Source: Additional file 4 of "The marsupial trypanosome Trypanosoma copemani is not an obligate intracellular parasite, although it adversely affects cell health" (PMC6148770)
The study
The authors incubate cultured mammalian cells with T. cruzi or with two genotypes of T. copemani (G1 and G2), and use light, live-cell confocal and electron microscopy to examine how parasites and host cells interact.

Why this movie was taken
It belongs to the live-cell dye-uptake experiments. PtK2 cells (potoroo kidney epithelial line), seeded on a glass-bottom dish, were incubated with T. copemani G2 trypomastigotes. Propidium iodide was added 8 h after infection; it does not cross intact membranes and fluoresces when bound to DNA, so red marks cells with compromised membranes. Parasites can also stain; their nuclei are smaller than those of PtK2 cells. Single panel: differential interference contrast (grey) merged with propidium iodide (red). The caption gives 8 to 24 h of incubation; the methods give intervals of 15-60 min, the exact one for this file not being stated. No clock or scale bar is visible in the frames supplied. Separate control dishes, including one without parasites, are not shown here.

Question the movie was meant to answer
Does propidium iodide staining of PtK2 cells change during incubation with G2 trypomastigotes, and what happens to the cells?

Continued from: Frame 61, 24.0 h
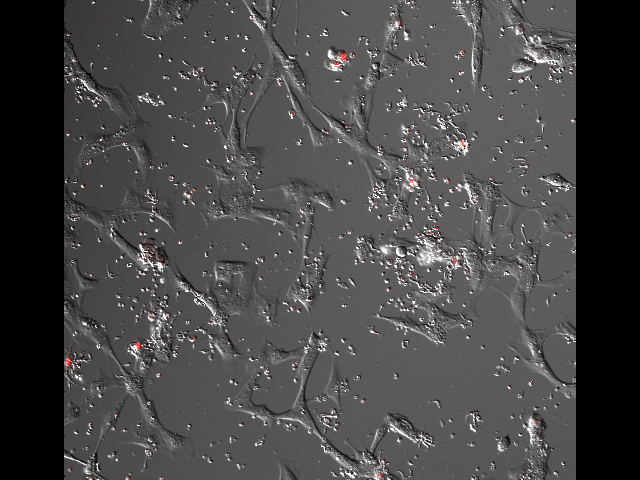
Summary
Living PtK2 cells exclude propidium iodide with intact membranes and stay spread through actin-tensioned adhesions. At 8 h most formed a thin, sealed network, with a handful of probable dead nuclei already stained and a few cells already contracted. Through 13.9 h nearly all kept their barrier, while trypanosomes accumulated in the focal plane to a peak near 12.8 h, probably mainly by arrival, and mobile aggregates passed overhead or lodged on cells. From about 14 h the network lost spread area: sheet-like cells narrowed, some bridges broke and gaps widened, probably as contractile tension exceeded weakening adhesion. Membrane failure stayed local. New stain appeared in a parasite-covered cell edge at 14.4 h, just after that edge tore loose; in a collapsed lower-left cell at 19.2 h; and in a recoiled upper cell at 22.7 h, with a second patch in its neighbour at 23.5 h. A bright nucleus at the left edge slid into view already stained. By 24 h most remaining PtK2 cells were thinner but unstained, and several older stained nuclei had faded.

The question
The movie answers partly. Propidium iodide staining does change: two or three probable PtK2 nuclei, and a smaller body that may be another, gain stain. There is no wave of permeabilisation, and fading of older nuclei means the total stained does not rise simply. The broader change is retraction and loss of spread area, mostly in unstained cells. Parasites sat on one edge for six hours before it stained, yet few touched the upper cell as it failed. In the study's parasite-free movie, cells stay spread and no nucleus stains from 8 to 24 h, which supports a parasite effect. That dish is far more confluent, however, and it is a single field, so cell density remains an alternative.

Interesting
1. Detachment precedes leakage. The lower-left and upper cells were narrowed and unstained from 8 h; each stained within about an hour of losing its stalk or tether, and the parasite-covered edge within about half an hour of recoiling. This suggests death on loss of adhesion before membrane rupture, rather than direct puncture. Confidence is moderate, from three sites. Annexin V, a caspase reporter and caspase inhibition, with uninfected controls at matched density, would test it.

2. Dead nuclei lose signal. The top, central and two lower stained nuclei are fainter by 24.0 h, the lower-right one collapsing between 16.8 and 17.6 h as its remnant domed up. Others, at the left edge and lower left, stay bright, so bleaching or field-wide defocus alone cannot explain it. DNA breakdown, local defocus or parasite cover could. Endpoint counts may therefore miss earlier deaths. Z-stacks and a histone reporter would separate these.

3. Parasites persist around dead or contracted cells while open substrate, crowded at 12.5 h, is sparser by 24.0 h. Debris or exposed DNA may trap them, or they may be attracted. Retention is moderately certain, its mechanism speculative. Tracking parasites near laser-killed cells, with and without DNase, would test it.

